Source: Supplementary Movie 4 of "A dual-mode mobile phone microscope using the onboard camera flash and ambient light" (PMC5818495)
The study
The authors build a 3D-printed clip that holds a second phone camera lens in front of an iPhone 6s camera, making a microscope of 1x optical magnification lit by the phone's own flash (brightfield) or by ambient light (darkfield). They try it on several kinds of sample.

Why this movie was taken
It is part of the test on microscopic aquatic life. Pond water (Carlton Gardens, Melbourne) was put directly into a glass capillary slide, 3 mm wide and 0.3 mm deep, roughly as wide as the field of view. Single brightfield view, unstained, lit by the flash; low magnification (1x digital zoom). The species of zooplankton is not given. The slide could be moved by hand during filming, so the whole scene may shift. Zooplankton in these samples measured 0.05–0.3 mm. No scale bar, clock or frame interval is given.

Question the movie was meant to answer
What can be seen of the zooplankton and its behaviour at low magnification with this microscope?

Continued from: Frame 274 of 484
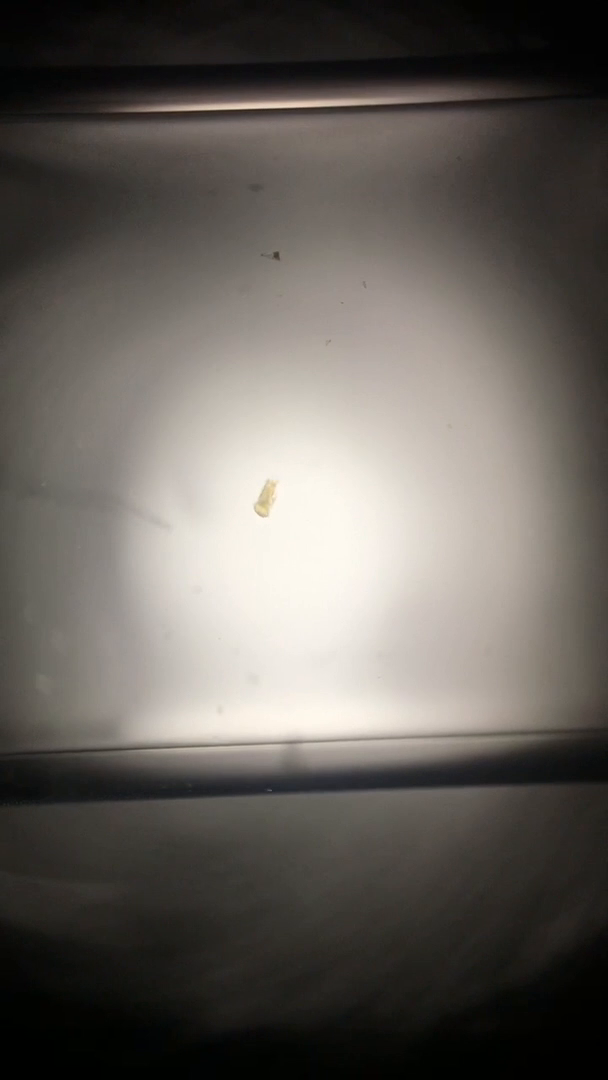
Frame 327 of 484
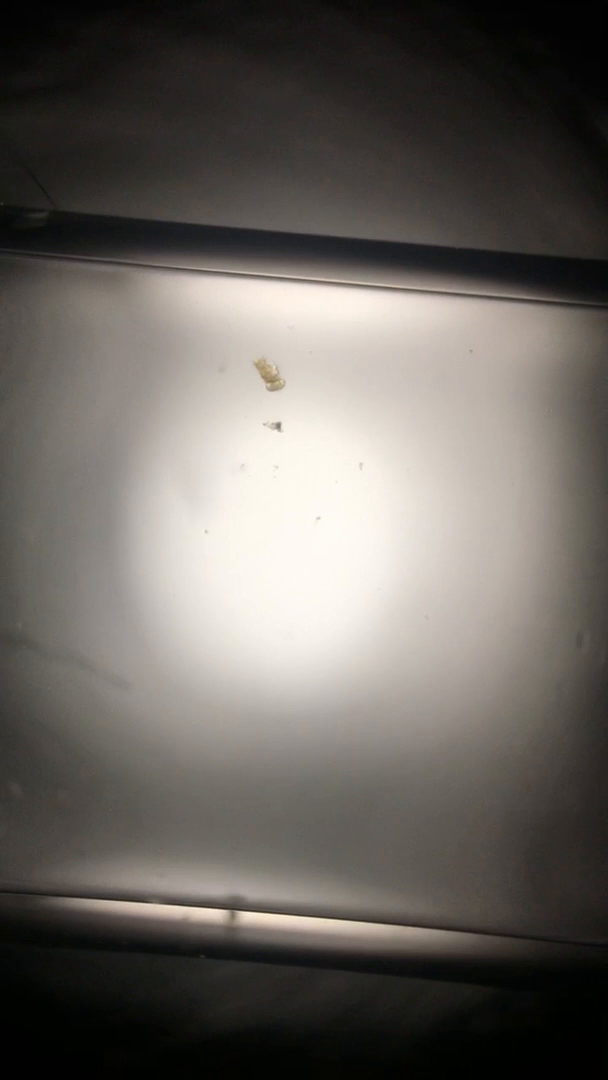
The lobed animal crosses the midline and swims toward the opposite side wall, the same wall at which it lingered early on but nearly 4 mm farther along the channel. Its heading keeps turning in the same sense as before, so its turn in open water has become a sustained, wide curve. Relative to the settled specks it covers about 1.4 mm net at a nearly even pace, close to its earlier average. It ends roughly 0.5 mm from the glass, without a visible pause. The path bows sideways by about 0.2 mm, and the body axis tilts first one way, then the other with it, while the rear lobes split apart and merge about every 14 frames. This again fits rolling along a helical path.

On the way, the animal passes a dark speck within about half a body length, perhaps at another depth, without slowing or circling. The speck keeps its spacing from its neighbours, so it was neither collected nor measurably dragged; it is probably stuck debris. At nearly 0.1 mm long, it also exceeds what *Brachionus* rotifers typically eat, so ignoring it says little about feeding on smaller particles.

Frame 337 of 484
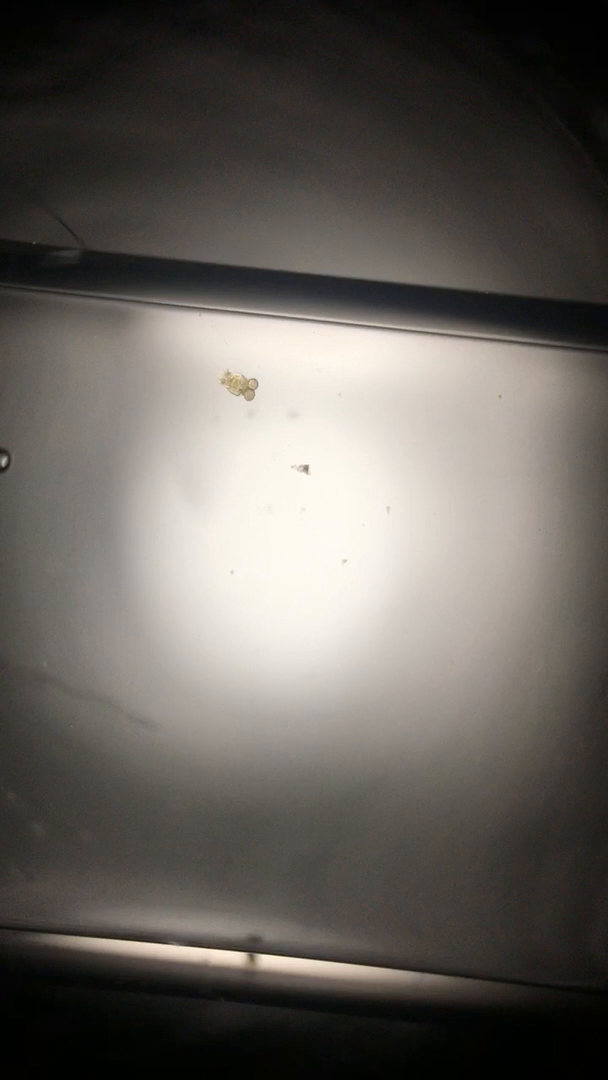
The lobed animal keeps cruising but turns to run more nearly alongside the opposite wall, well before contact. Relative to the settled specks it advances about 0.3 mm, roughly one and a half body lengths, at its usual pace. Its axis swings smoothly by about 25–30° while the gap to the glass narrows to about 0.35 mm. This could be steering or another bend of its helical path.

The body rolls as it turns. It looks slender at first, with the rear lobes stacked; then the trunk broadens, frontal points appear, and two clear-rimmed spheres, each roughly 60 µm across, separate side by side at the rear. A flattened body rolling from edge-on to face-on explains these changes together. This is the clearest support yet for a *Brachionus*-like female carrying two eggs, although cilia and egg type remain unresolved.

Two faint, defocused specks, one initially overlapped by the animal, stay with the slide as it leaves, probably because they lie at another depth.

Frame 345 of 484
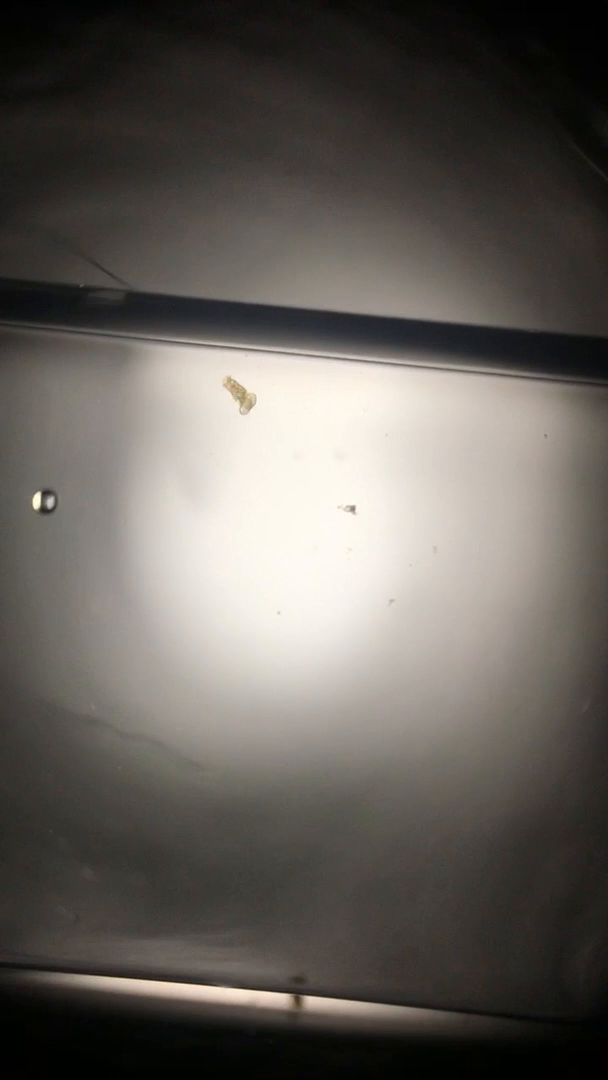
The lobed animal keeps cruising, now angling back toward the opposite side wall. Relative to the settled specks it advances about 0.26 mm at its usual pace, pigmented end leading, while its axis swings roughly 30° toward the glass. The front closes to about 0.15 mm from the wall, without visible contact. This undoes the previous swing alongside the wall, so that turn now looks more like part of a weaving, probably helical, course than wall avoidance.

The animal also rolls. The broad trunk with two spheres side by side becomes a slender one within a few frames, and the spheres slide into overlap as a single clear-rimmed oval, offset to one side of the rear. Having gone from narrow to broad to narrow, the trunk is evidently flattened, as in *Brachionus*, although continuous rotation and rocking look alike here. A thin projection briefly shows beside the trunk near the eggs; it could be the foot or a spine.

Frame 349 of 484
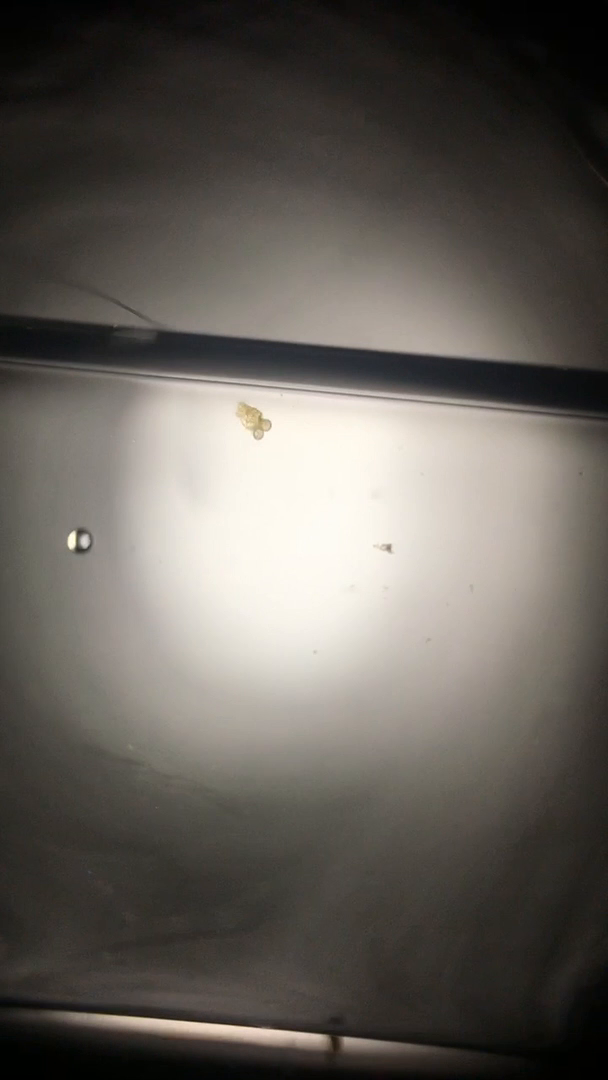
The lobed animal keeps closing on the opposite wall while it rolls its broad face back into view, so propulsion and rolling continue together even near the glass. Relative to the settled specks it advances about 0.13 mm at its usual pace, pigmented end leading, and its front comes to within roughly 0.08–0.09 mm of the wall. It makes no visible contact and does not yet turn, and its axis barely changes.

Meanwhile the slender trunk broadens steadily and the overlapped rear oval opens frame by frame into two clear-rimmed spheres side by side. Their smooth separation confirms two attached bodies, most likely eggs, rather than one that changes shape. The broad view recurs about 12 frames after the last one. If a flattened *Brachionus*-like body rotates continuously, that is half a turn in roughly 0.4 mm of travel, but rocking back would look the same. The thin projection seen beside the trunk is no longer distinct, so its identity stays open.

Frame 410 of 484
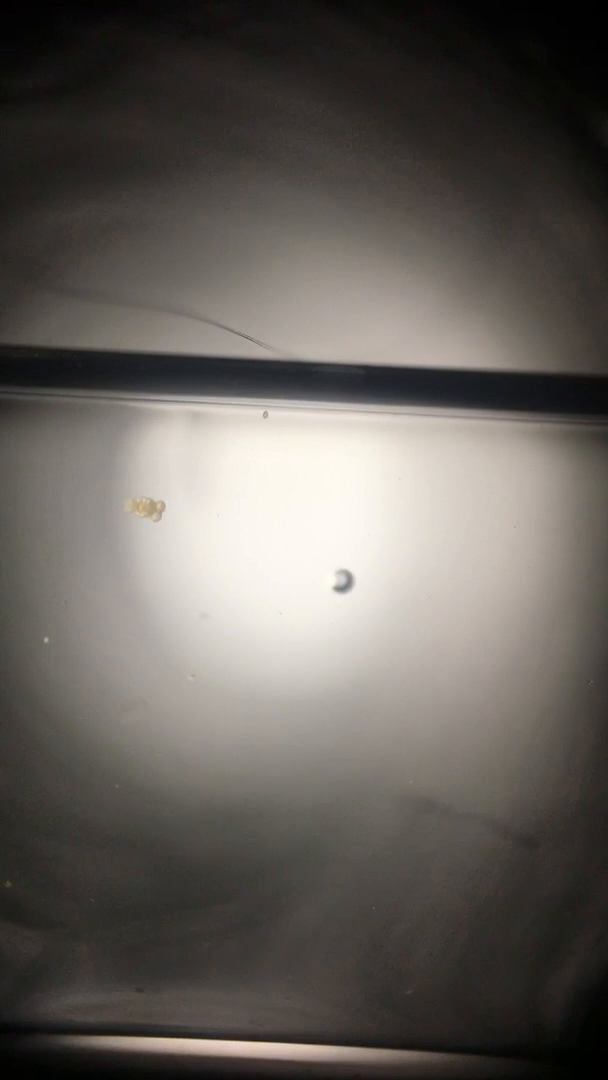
The lobed animal curves away from the wall and cruises on along the channel, with no pause like the one it made at this same wall early on, some 3 mm away along the glass. Relative to the bubble and settled specks it covers about 1.75 mm at its usual even pace, pigmented end leading, while its gap to the glass grows to about 0.5 mm. No contact is seen. Its mean heading keeps bending in the same sense as on its way across the channel, so the wall need not be the cause; a standing bias in ciliary thrust would do, though steering or hydrodynamic deflection could add to it.

Its rolling and weaving are now clearly rhythmic. The body axis swings toward the wall and away again about every 30 frames, or 0.85 mm of travel. Within each swing the broad trunk with two separated spheres appears twice, about 15 frames apart: once as the body points away from the wall and once as it points slightly toward it. A slender trunk with overlapped spheres comes between. Two broad views per swing are what one full roll of a flattened body gives, front and then back, so continuous helical rolling is favoured over rocking, although two turns per cycle remain possible. Steady ciliary thrust from a slightly asymmetric body would produce such a path.

A thin line beside the trunk reappears at the same phase, so it is probably a fixed part, such as a foot or spine.

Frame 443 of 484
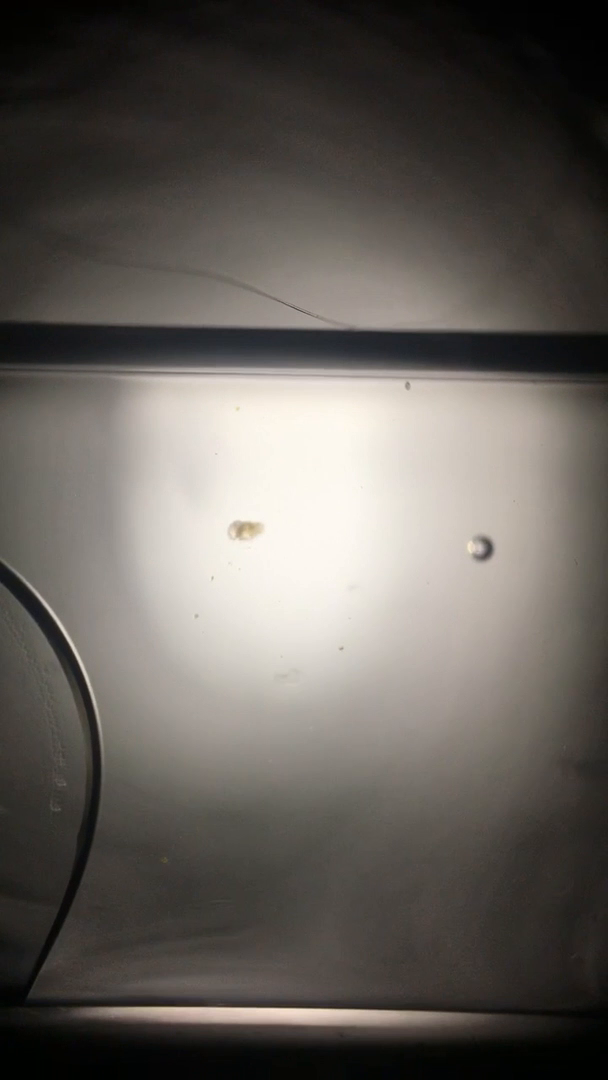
The lobed animal breaks off its helical cruise and makes another U-turn, this time in open water. For the first third of the interval it holds its usual pace, covering about 0.27 mm relative to the bubble and settled specks. It then slows to roughly a third of that speed while its pigmented end swings smoothly through about 180°, by way of mid-channel, to face back along its route. The turn has the opposite sense to those it made at the wall early on, and the same sense as its long curve through the channel. The outline shortens from about 0.20 to 0.165 mm and loses sharpness, so it probably also tilts or changes depth. By the end the axis is still turning slightly, but the body gains almost no ground.

The nearer wall is over 0.6 mm away and the large meniscus about 1 mm, so contact cannot have triggered this turn. That weakens the earlier suggestion that the glass caused the turns made beside it; such turns may be spontaneous or follow an unseen cue. A swing this tight, with forward speed falling, suggests that thrust became uneven or the body bent, probably through altered ciliary beating or muscle action. Small specks lie nearby, but feeding is not shown.

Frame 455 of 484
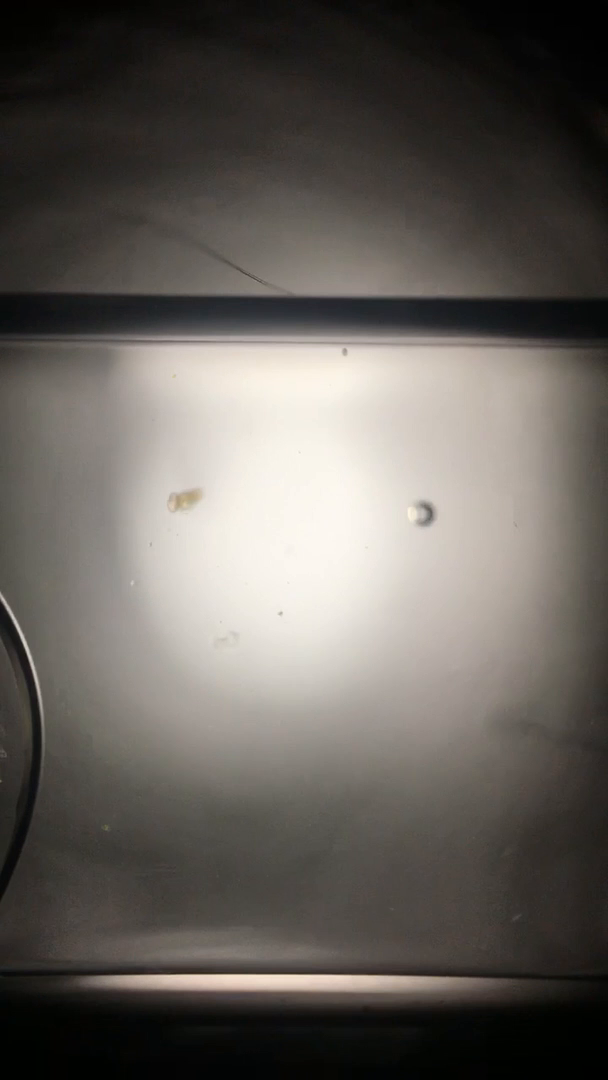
The lobed animal has stopped travelling and keeps pivoting almost on the spot, extending its U-turn rather than swimming off along the new heading. Nearly all of its displacement is the slide's: against the bubble and settled specks it shifts only about 15–20 µm, a tenth of its length or less. Its axis meanwhile swings a further 15–25° in the same sense, gradually, so the pigmented end now points obliquely toward the nearer wall, still about 0.7 mm away.

The rear lobes also stay partly overlapped instead of repeating the apart-and-together sequence, although a half-turn took about 12 frames while it cruised. Forward thrust and rolling thus seem to fall together, as expected if both come from the same ciliary beat, while slight asymmetry or body bending still turns it. The rear swings at least as much as the front, giving no sign of anchoring by a foot, though this is near the limit of measurement. Nearby specks are not drawn in, so feeding remains unshown.

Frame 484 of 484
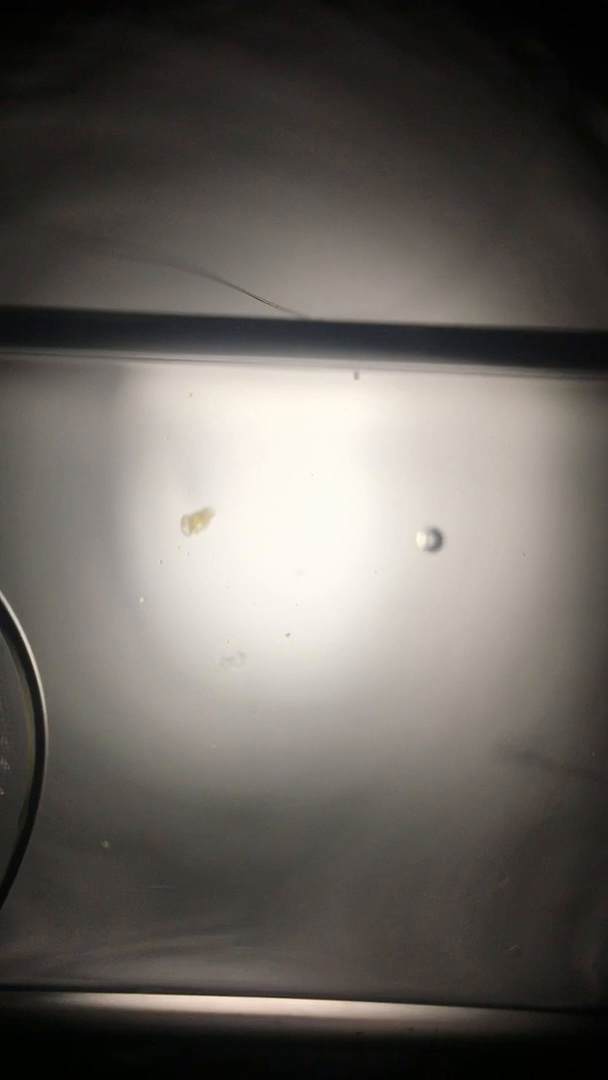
The lobed animal is still lingering in open water at the end of the movie, and its pivot is slowing. Relative to the bubble and settled specks it shifts only about 20–25 µm, roughly a tenth of its length, although cruising would have carried it about 0.8 mm in this time. After allowing for the slide's slight rotation, its pigmented end swings about another 10–15° toward the nearer wall, more slowly than before. Its trunk becomes slightly broader, while its length dips by about a tenth midway and recovers, with a clear lobe still at the rear. It probably rolls a little or tilts while holding station.

Such a long pause without wall contact shows that the animal can suspend cruising away from surfaces. Reduced or rebalanced ciliary beating is plausible; anchoring by a foot, for instance to the glass above or below, is unproven, and nearby specks show no feeding current.

Low magnification thus reveals its behaviour, alternating steady rolling cruises with pauses and tight turns, and a body that fits an egg-carrying, *Brachionus*-like rotifer. It does not resolve the cilia that would confirm how it swims.

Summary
The main actor is a translucent animal about 0.2 mm long, probably an egg-carrying rotifer. It swims steadily where viscosity dominates, presumably by ciliary thrust, although no cilia are resolved. With no clock, times are frame numbers.

It swims to the nearer wall, stops just short of touching (about 38), turns full circle there (41–61) and holds still (61–79). It makes a U-turn by frame 91. Until about frame 420 it cruises almost without interruption, at a nearly even 25–30 µm per frame after removing the slide's shift. This 9 mm cruise is one wide loop that keeps bending in the same sense, by about 300° in all. It skirts the air bubble (111–152), runs near the far wall and curves off it in open water (162–274), and recrosses the channel. It passes within 0.1 mm of the first wall, about 3 mm from its early pause (349–360), and heads back along the channel (410). The body rolls and weaves as it goes, with two clear spheres always at its rear. It makes a tight U-turn in open water by 443, then slowly pivots with little travel to the end (455–484), some 0.7 mm from where it began.

Smaller bodies also move. One speck crosses to the far wall (1–76). An oval body leaves the first wall, turns back, runs along the glass and leaves it again (27–162), so it is probably a slow protist. Another speck creeps along the far wall and lifts off (162–220). Most other specks stay fixed to the slide.

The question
The movie answers partly. Behaviour is clear: one animal can be followed throughout, and its motion separated from the slide's. Tight turns appear at 41–61, 80–91 and 421–443, cruising with rhythmic rolling at 91–420, and pauses at 61–79 and 440–484. Form is coarser: a flattened, pigmented trunk, short frontal points and two rear spheres are visible (27, 203, 337, 349). These suggest a *Brachionus*-like rotifer, but do not prove it. A more magnified movie from the same study shows a similar two-egg animal with a toothed front margin, which supports the reading. Cilia, gut, mouthparts and a definite foot are not resolved here, so how it swims is inferred and feeding is not shown. Smaller swimmers are detectable but unidentifiable. One animal, with no frame interval, gives neither typical behaviour nor true speed.

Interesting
1. The animal appears to swim on a helix whose mean course itself curves. Heading swings about every 27–30 frames, or 0.8 mm, from about frame 200 to 410 (more slowly before), and the broad body face shows twice per swing, as one full roll predicts. Helical swimming is described as characteristic of rotifers (PMC10121490). Averaging over each turn could keep an asymmetric, egg-laden body on course, yet the path still bends one way for 300°. The helix is well supported; the cause of the bend, such as biased thrust, light or the channel, is a guess. Fast 3D tracking of females with and without eggs would test this.

2. Tight turns occur both beside the glass (41–91) and far from any wall (421–443), in opposite senses, and rolling weakens with forward speed. Turns may be spontaneous, and thrust and roll may share one ciliary drive. The behaviour is well supported, the mechanism is not. Many animals could be tracked under constant, then altered, light or food, with high-speed imaging of the ciliary crown.

3. The two spheres, each roughly 60 µm, look like carried eggs and stay attached through every turn. *Brachionus* females can carry two attached asexual eggs, and male eggs are considerably smaller (PMC8134563). Eggs are likely, their type uncertain. Isolating such females, measuring the eggs and hatching them would tell.

